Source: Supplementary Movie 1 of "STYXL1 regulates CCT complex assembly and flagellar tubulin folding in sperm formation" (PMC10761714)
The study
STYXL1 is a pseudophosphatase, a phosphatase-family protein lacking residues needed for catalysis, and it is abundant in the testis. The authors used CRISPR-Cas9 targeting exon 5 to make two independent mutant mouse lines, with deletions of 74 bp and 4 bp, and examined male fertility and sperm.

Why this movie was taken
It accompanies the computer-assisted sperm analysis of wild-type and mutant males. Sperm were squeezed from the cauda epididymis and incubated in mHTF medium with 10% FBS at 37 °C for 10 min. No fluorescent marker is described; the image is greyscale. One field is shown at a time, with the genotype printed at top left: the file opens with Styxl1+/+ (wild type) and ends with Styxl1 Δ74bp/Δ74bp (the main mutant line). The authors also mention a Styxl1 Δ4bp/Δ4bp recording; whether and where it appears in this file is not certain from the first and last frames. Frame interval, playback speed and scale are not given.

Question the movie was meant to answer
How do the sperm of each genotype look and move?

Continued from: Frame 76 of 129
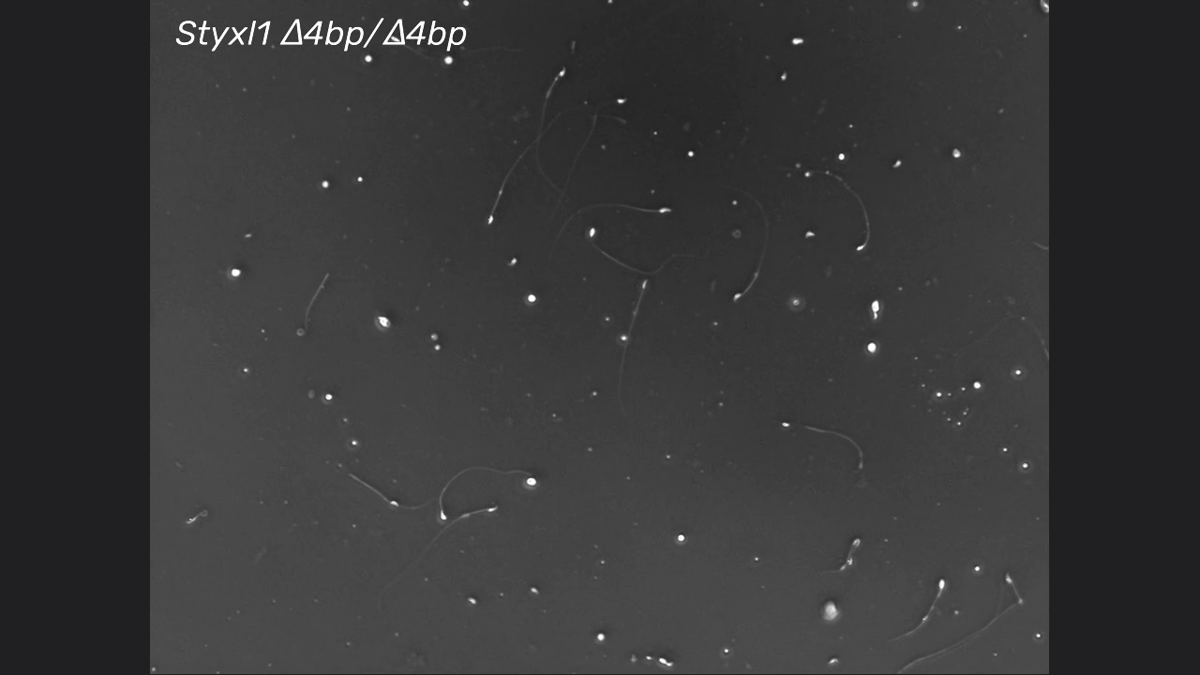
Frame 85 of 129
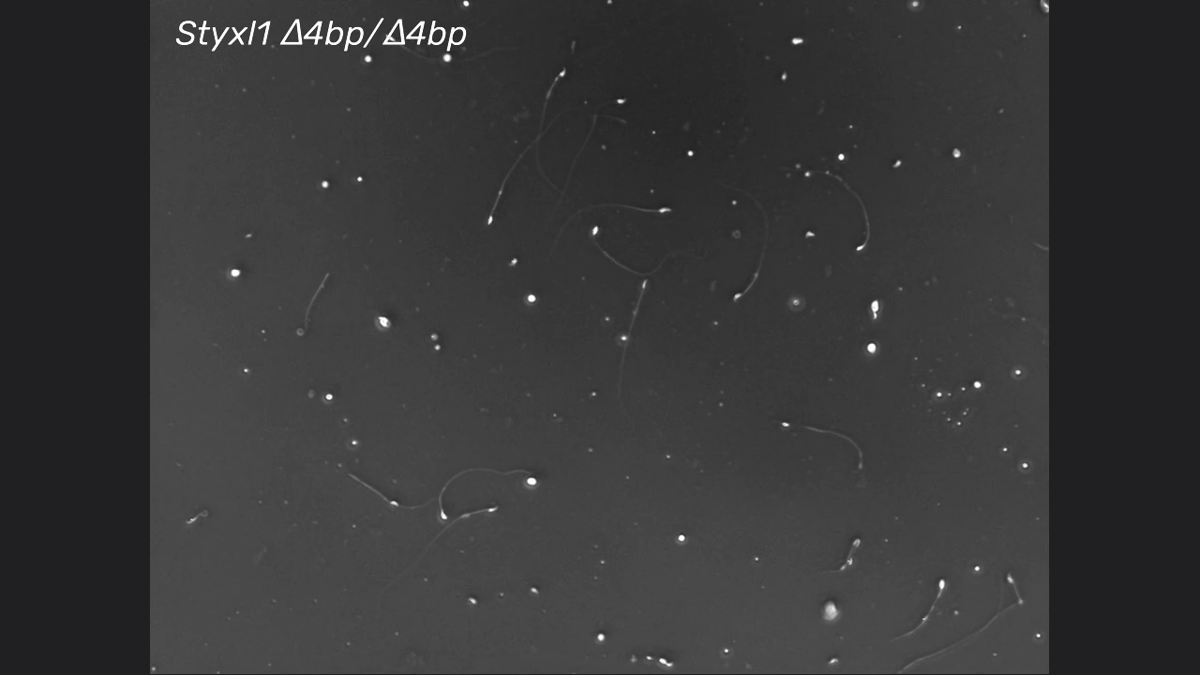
Residual motor activity persists in a few Styxl1 Δ4bp/Δ4bp sperm while most stay still. At the right edge, the head of one swimmer is already outside the field, but its faint trailing flagellum still arches, flattens and arches again, so the axoneme is cycling. The sperm near the top edge, partly hidden by the printed genotype, goes on bending its tail; since this sample began it has crept head-first by about the length of a midpiece. Near the centre, the small-headed sperm rocks its head by less than a head length as its tail bend changes, most likely weak or tethered beating because nearby particles hardly move.

Nearly all other tailed cells keep the same curves, including the tangled group at lower left and the cell with the head-tail gap. A live axoneme should alternate its bends even when the head is stuck, as tethered wild-type sperm did, so attachment to the glass alone is a poor explanation. These flagella are probably not cycling, through faulty construction, lack of ATP or death. Since motile cells leave and none enters, this field now underestimates the mutant's residual motility.

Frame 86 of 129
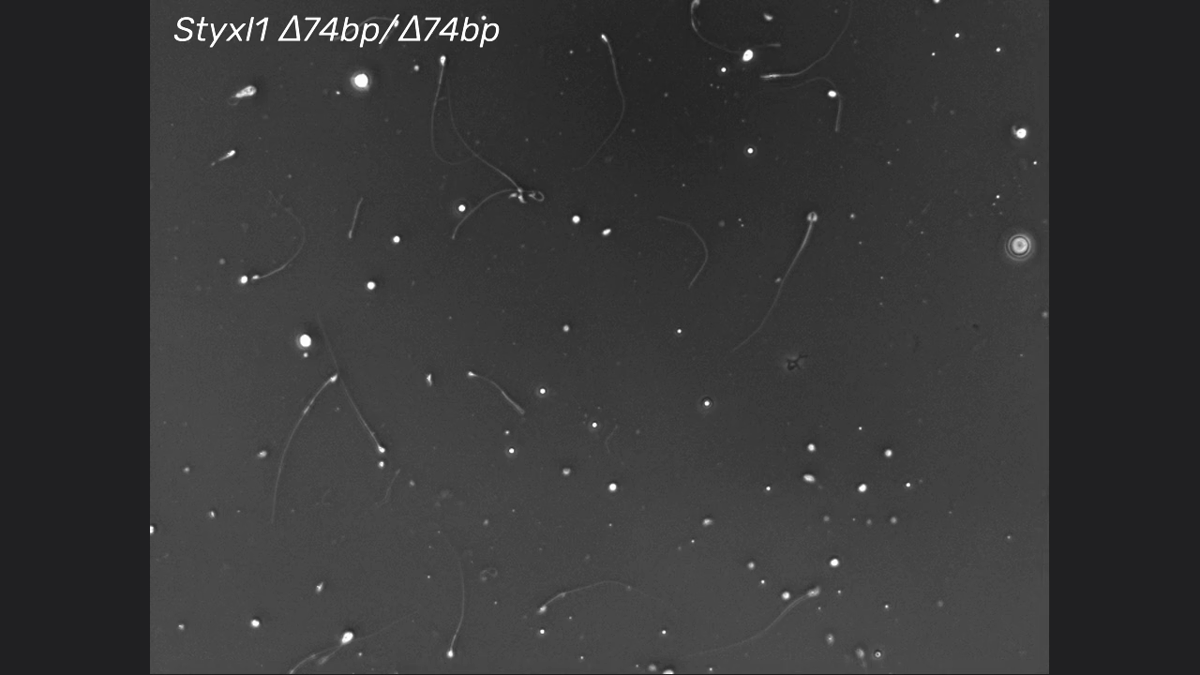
The movie now samples a Styxl1 Δ74bp/Δ74bp male, the main mutant line, so nothing here continues from the Δ4bp cells. Like 4, 74 is not a multiple of three, so this deletion should also shift the reading frame and probably remove normal STYXL1.

The outcome looks much the same: only about twenty tailed sperm and tail fragments lie among compact, tailless bodies, and most heads are small or blunt. One short, rod-like piece has no obvious head, another cell's tail ends abruptly, a small angular body may be a detached head, and one cluster combines several head-like pieces with a tight loop. Several long flagella still form, so assembly is not blocked outright. Faulty head shaping and tail building or attachment in spermiogenesis would fit, although breakage during sperm release could contribute.

A similar defect in an independent line makes an off-target edit less likely. Motility cannot be judged yet.

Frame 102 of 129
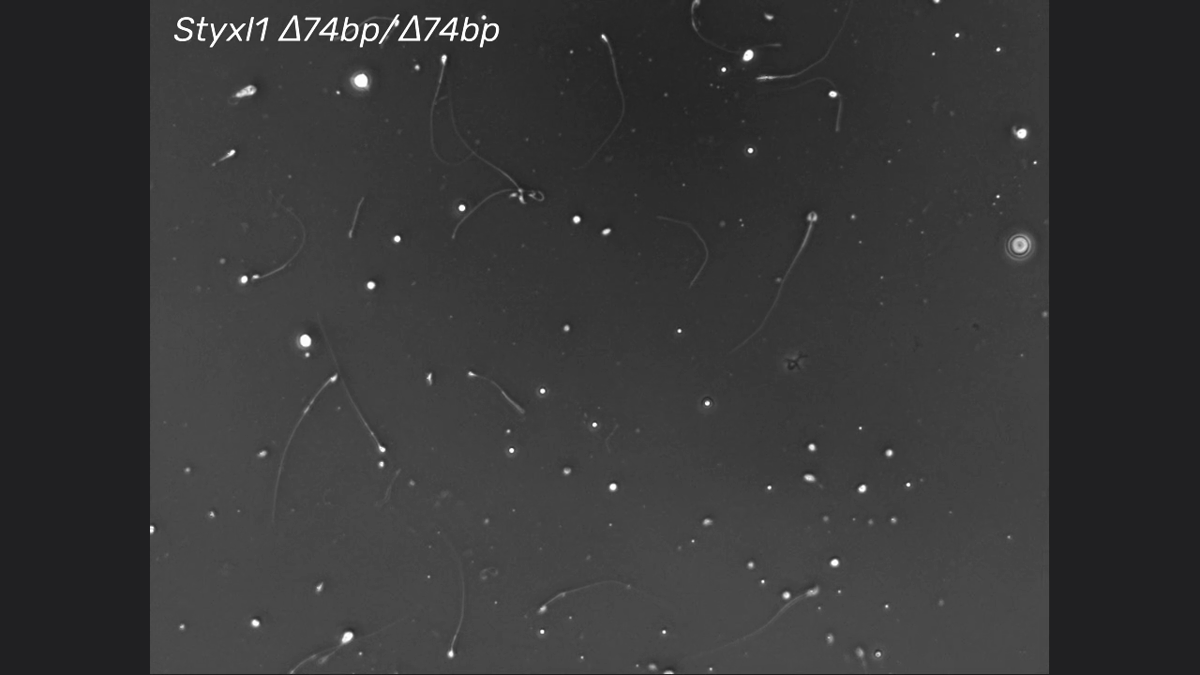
The Styxl1 Δ74bp/Δ74bp sperm are nearly all inert, but one long flagellum is still beating. The sperm near the top edge repeatedly reverses its midpiece bend, from flat to tilted and back every few frames, yet its head advances by only about half a head length. Particles beside it stay put, so neither flow nor slippage explains the rocking; this cell probably has ATP and some cycling dynein, with a wave too weak or a head too tethered to give travel.

Most others hold the same curves. The sperm with a rounded head and long, gently bent tail right of centre keeps its whole outline, as do the short, headless and tangled pieces. A long tail therefore does not guarantee a working motor. At upper left, another long tail loop changes shape slightly with almost no head movement, perhaps faint activity.

No swimmer leaves the field during this interval, so the stillness here is not explained by the edge losses that biased the Δ4bp sample. The shared phenotype of few sperm, poor form and little movement strengthens the link to STYXL1 loss. Whether the inert axonemes are misassembled, starved of ATP or in dead cells remains unresolved.

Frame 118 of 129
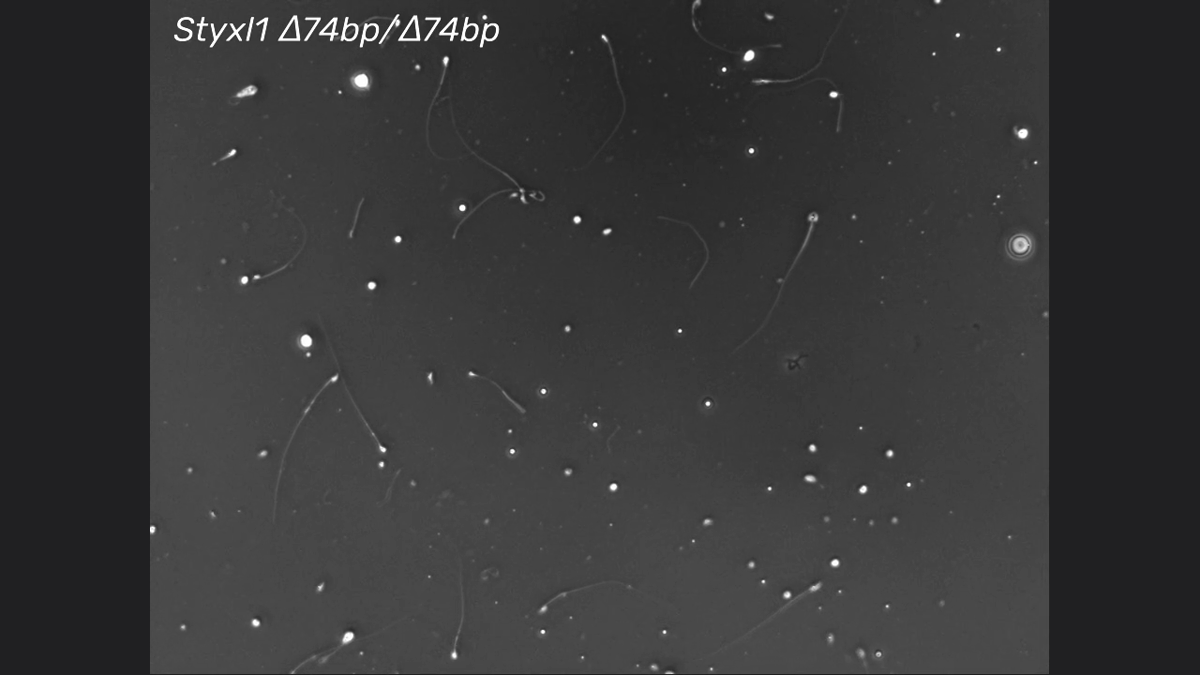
A small residue of motor activity survives in the Styxl1 Δ74bp/Δ74bp sperm, but it yields almost no travel. The sperm near the top edge keeps changing the bend of its midpiece, from straight and tilted to flatter and bowed and back again. Meanwhile, its head shifts by less than a head length. Flow or slippage would not rock the flagellum back and forth beside nearly fixed particles. Weak bending, poor wave propagation or a tethered head could each explain the lack of progress.

Near the bottom edge, another long-tailed sperm shifts its head slightly while its flagellum sways, perhaps from similarly weak activity. At lower right, a third slowly straightens its S-shaped tail and swings its head by about half a head length; no regular beat is clear. The long-tailed sperm right of centre stays rigid, as do the short and headless pieces. The defect therefore looks graded between cells: most flagella are inert, while a few long ones bend without effective propulsion.

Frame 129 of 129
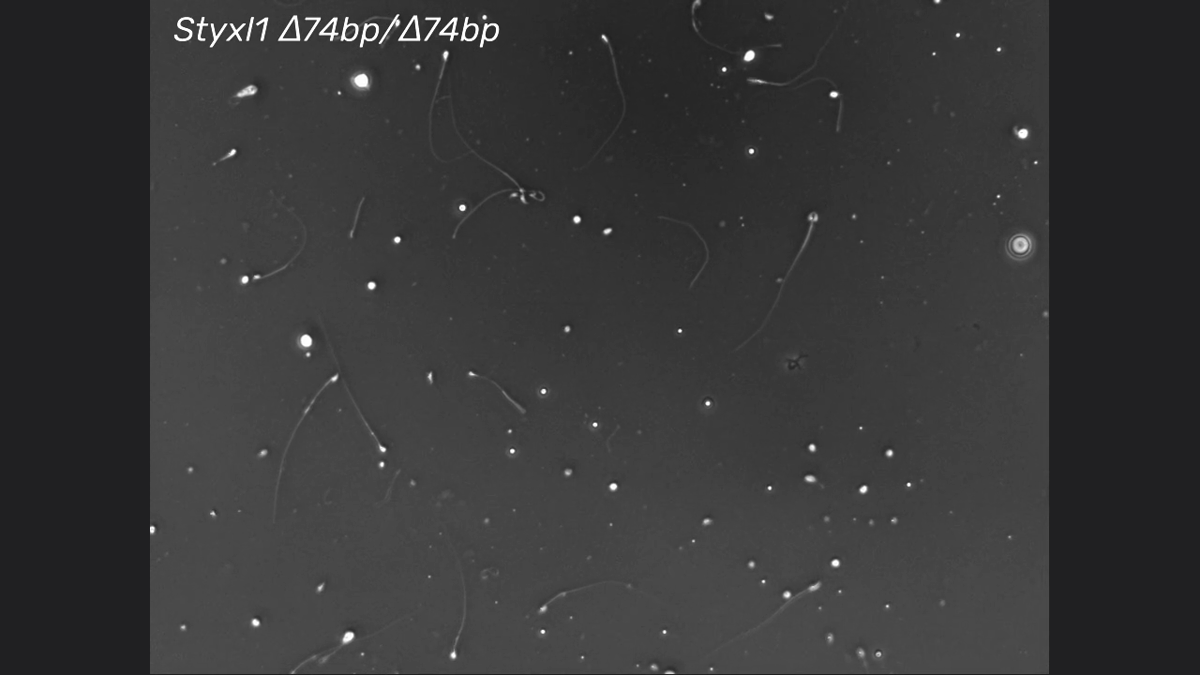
The Styxl1 Δ74bp/Δ74bp sperm finish almost immobile, with the little motor activity left in them still failing to become useful travel. The sperm near the top edge keeps rocking its midpiece between a tilted and a flatter, bowed pose, while its head gains less than half a head length. The repeated reversal supports cycling dynein in this cell. At upper left, another sperm edges head-first by about half a head length as its long tail loop shifts slightly. The tangled cluster beside it stays put, so weak beating is more likely than flow.

Nearly all other tails, long or short, hold their curves. Against the travelling wild type, both mutant lines show few, poorly formed and mostly inactive sperm, which points to STYXL1 being needed to build functional sperm, probably during spermiogenesis. The movie cannot show whether the axoneme, energy supply or cell survival fails, and single fields cannot give motility rates.

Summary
Mouse sperm swim when ATP-driven dynein slides the axoneme's microtubules and the resulting bending waves push against viscous fluid. Spermatids build this machine in the testis; the movie shows only the finished cells. No time scale is given, so times are frame numbers.

In frames 1–43, dense wild-type sperm, many with hooked heads and one long tail, beat independently. Most travellers follow arcs or near-loops: ten followed for 26 to 43 frames turned by about 50 to 240 degrees, in both directions. In other mouse sperm, circling reflects an asymmetric beat in cells that do not roll (PMC4354980). Others pivot about apparently stuck heads, and a minority, perhaps a quarter to a third, keep their place.

In frames 44–85, the Δ4bp/Δ4bp field holds only about twenty tailed sperm among compact, tailless bodies. Many heads are blunt and some cells are folded or fragmented. Three travel: one leaves at the right edge before frame 60, a second pushes its head past that edge while its tail still beats at frame 85, and a third creeps about a midpiece length near the top edge, partly hidden by the label. Two more shift weakly; most hold one pose.

In frames 86–129, the Δ74bp/Δ74bp sperm look similarly sparse and malformed. Nearly all keep the same curves. One near the top edge rocks its midpiece throughout but creeps forward by little more than a head length, and about three other long-tailed cells shift slightly.

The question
Wild-type sperm are numerous, mostly well formed and actively swimming, usually along curved paths (frames 1–43). Sperm from both mutant lines are sparse, often malformed and mostly immobile. Δ4bp/Δ4bp retains a few swimmers (frames 44–85), while Δ74bp/Δ74bp shows only weak bending with almost no travel (frames 86–129).

The movie answers clearly how these fields look and differ in movement, but only partly how the genotypes differ. It shows one field each, without a time scale, and sample dilution is unknown. Agreement between independent lines supports a role for STYXL1. Whether the two lines differ in severity, and whether assembly, energy supply or survival fails, remains open.

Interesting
First, several long Δ74bp/Δ74bp flagella stay rigid while the few that bend are also long, and short or headless pieces never move (frames 86–129). A long tail may be needed for motor function but does not ensure it. The immobility is clear; its cause is not. Viability dyes, ATP assays, electron microscopy and ATP reactivation of demembranated sperm could separate death, energy failure and axonemal faults.

Second, mutant samples contain apparently headless tails, short pieces and one sperm with a head-tail gap (frames 44 and 86). The head-tail junction may be weak, or the cells may break during release. I am moderately sure of the forms but unsure of their origin. Gentle release, junction-protein staining and comparison of testicular with epididymal sperm would test this.

Third, compact tailless bodies accompany the mutant sperm: roughly 27 and 36 larger round, still bodies in the Δ4bp and Δ74bp fields, against about 12 in wild type. They could be detached heads, cell remnants or germ cells shed early from the testis. Their identity is a guess, and dilution is unknown. DNA, acrosome and germ-cell stage markers, alongside testis and epididymis histology, could identify them.

